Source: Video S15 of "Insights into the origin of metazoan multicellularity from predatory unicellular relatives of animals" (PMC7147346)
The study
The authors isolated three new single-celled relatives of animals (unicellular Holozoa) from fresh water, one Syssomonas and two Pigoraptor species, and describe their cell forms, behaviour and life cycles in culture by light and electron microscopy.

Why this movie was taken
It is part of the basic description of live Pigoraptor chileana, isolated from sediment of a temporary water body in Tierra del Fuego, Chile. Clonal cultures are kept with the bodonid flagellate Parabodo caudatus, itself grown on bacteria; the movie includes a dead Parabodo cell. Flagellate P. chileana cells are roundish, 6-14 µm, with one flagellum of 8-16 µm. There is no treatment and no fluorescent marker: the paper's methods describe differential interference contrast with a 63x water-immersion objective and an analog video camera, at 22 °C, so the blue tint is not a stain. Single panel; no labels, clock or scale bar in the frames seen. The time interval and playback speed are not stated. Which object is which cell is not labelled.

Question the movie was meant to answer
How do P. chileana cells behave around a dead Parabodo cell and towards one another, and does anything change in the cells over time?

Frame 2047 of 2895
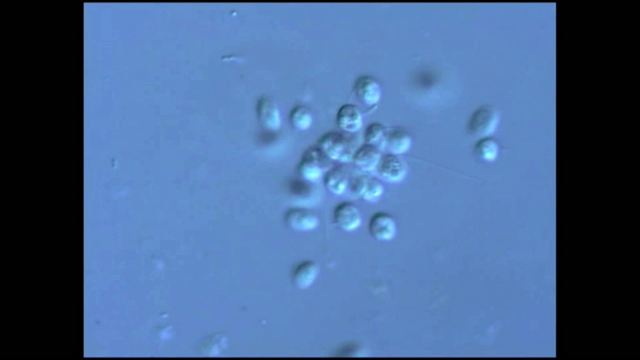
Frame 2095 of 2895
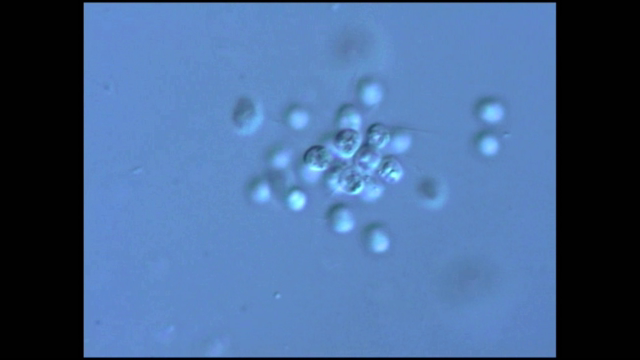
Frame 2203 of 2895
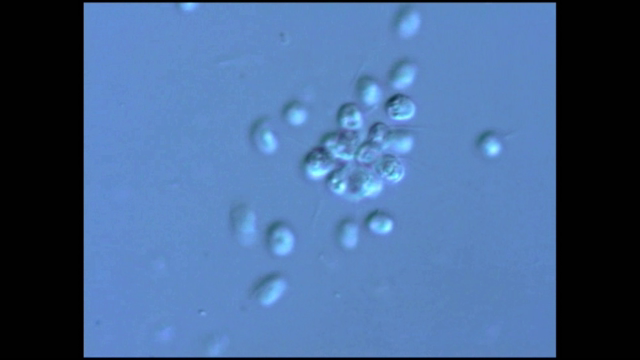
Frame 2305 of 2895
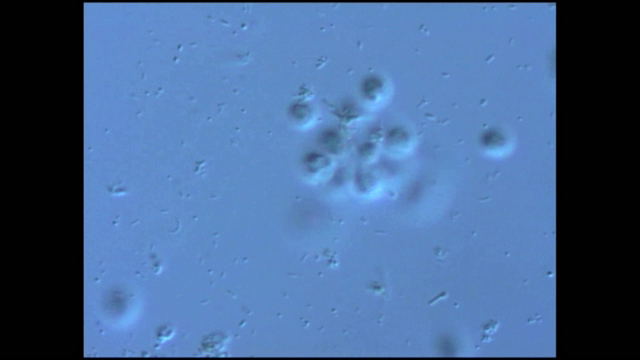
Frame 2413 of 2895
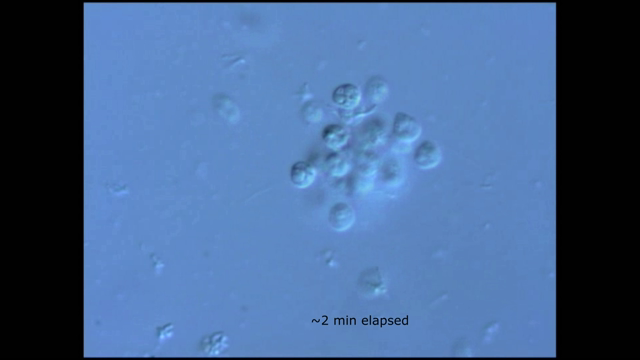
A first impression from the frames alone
Attraction and retention are separate: core fixed, rim exchanging. Seen: about eleven core cells keep nearly the same arrangement, while oval swimmers arrive at the edge, touch or overlap residents, and leave. Inference: a diffusible cue brings cells close, but holding them needs something at the centre, such as the food remnant or a feeding attachment. Neighbour contact alone does not hold them. Reported easy disintegration of aggregates fits weak cell-cell adhesion.

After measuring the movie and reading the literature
Feeding cells stay while many newcomers leave
Around one dead prey cell, 8 of 10 predator cells packed against the food stayed put through one short continuous shot, against 3 of 10 named cells outside the pack, but two more outside cells also stayed for most of the shot, so being at the food is not the only thing that holds a cell.

Not tested, first: nothing here removes the food, applies flow, or measures a chemical gradient, and no prey-free P. chileana gathering was available. The one test that could be run, dwell against distance, is unsettled among outer cells (rho -0.53, n=10, p 0.12). Adding core cells gives p 0.003, but that is partly circular.

Pigoraptor chileana gathers around a dead Parabodo cell and sucks it out in company. The first reader proposed a fixed core and an exchanging rim, and inferred that attraction and holding are separate.

The pixels support a weaker form. In one continuous shot (frames 1986-2391), 8 of 10 core cells keep their places at matched focus; two are lost from view by 2236, by departure or change of focal layer. Of ten named outer cells, five leave or are lost early, but T1, T2 and UL stay for all 405 frames, R about 350 and BR about 290. So to the end of the shot it is 8 of 10 against 3 of 10; for at least 290 frames, 8 of 10 against 5 of 10. Neither contrast is statistically firm, and this is a single gathering. The template tracker clung to background, so identities rest on viewing.

The best explanation is ordinary joint feeding. Core cells are teardrops with narrow ends meeting at one point; S14 shows this better. By the end the granular prey body is gone and the crowd empties from about 11 to 0, the last cells on the leftover strand; S16 ends alike. These other movies were judged by eye, not counted. That the narrow ends are feeding attachments, and that a soluble cue draws swimmers, is inference.

Two rivals survive. Outer residents may be settled on glass or debris, as some unlabelled cells in S14 seem to be. Contact may also hold cells: in S11 a Syssomonas chain persists among visitors with no obvious prey, in another genus. A thread does not tether R, because it swings away while R stays.

The paper already says that feeding cells attract others, probably by signalling, that arrivals adhere to the prey and partly merge, and that aggregations disintegrate easily; the figures viewed give single stills. Several Colpodella on one Parabodo and stable Ministeria aggregates are known. What is left is a short, uncontrolled count of turnover. The least expected part is the long stay of 4 of 10 outer cells 22-43 um away.

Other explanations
1. Attachment to glass or debris, independent of food. T1/T2 sit by the forked strand, UL by a triangular particle; in S14 a top cell and a lower-right pair (unlabelled, perhaps not Pigoraptor or not active) stay throughout. About 50% for the outer residents; about 15% as main reason for the core. Against for the core: convergence on one point.

2. Cell-to-cell sticking or partial merging. The paper says adjacent cells can partially merge during feeding; in S11 about three touching Syssomonas persist from 1 to about 1001 with no obvious prey while visitors leave. About 20% as main cause; not excluded as a contributor.

3. Thin processes as tethers. Lines radiate from the core, but the one towards R at 1986-2021 points elsewhere by 2061-2101 while R stays. Their nature is not resolved. About 5%.

4. Crowding or focus artefact. Made unlikely for 8 of 10 core cells by recurring arrangement and texture at matched focus; not excluded for the other 2, nor for replacement of a cell in the same place during refocusing.

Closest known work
Nearest: PMC7147346 (source, passages opened): same behaviour, with attraction and adhesion of arrivals to prey already proposed; left as new is only a hand count of who stays in one shot. PMC8293349 (passages opened, Colpodella): attachment to Parabodo caudatus and four predators on one prey; fixed cells, unrelated lineage, no turnover. PMC13366479 (passages opened, Ministeria vibrans): filasterean aggregates with long-term stability and likely feeding benefit; bacteria as food, not one dead prey. PMC13128348 (opened, no matching passage; abstract mentions initial prey attachment). PMC13171883 (abstract only, Capsaspora): lipid-triggered aggregation by filopodia retraction. No paper timing core against rim cells in Pigoraptor was found; the search matched titles and abstracts only.

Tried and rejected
Blob detection and linking: tracks broke at focus changes. Adaptive templates: latched on to background. Occupancy: saturated in the core. Thread tether for R: rejected. 'Rim exchanges' as a rule: rejected, 5 of 10 outer cells stayed at least 290 frames. 'Contact alone does not hold them': not accepted; this movie has no contact-only group and S11 suggests otherwise in another genus.

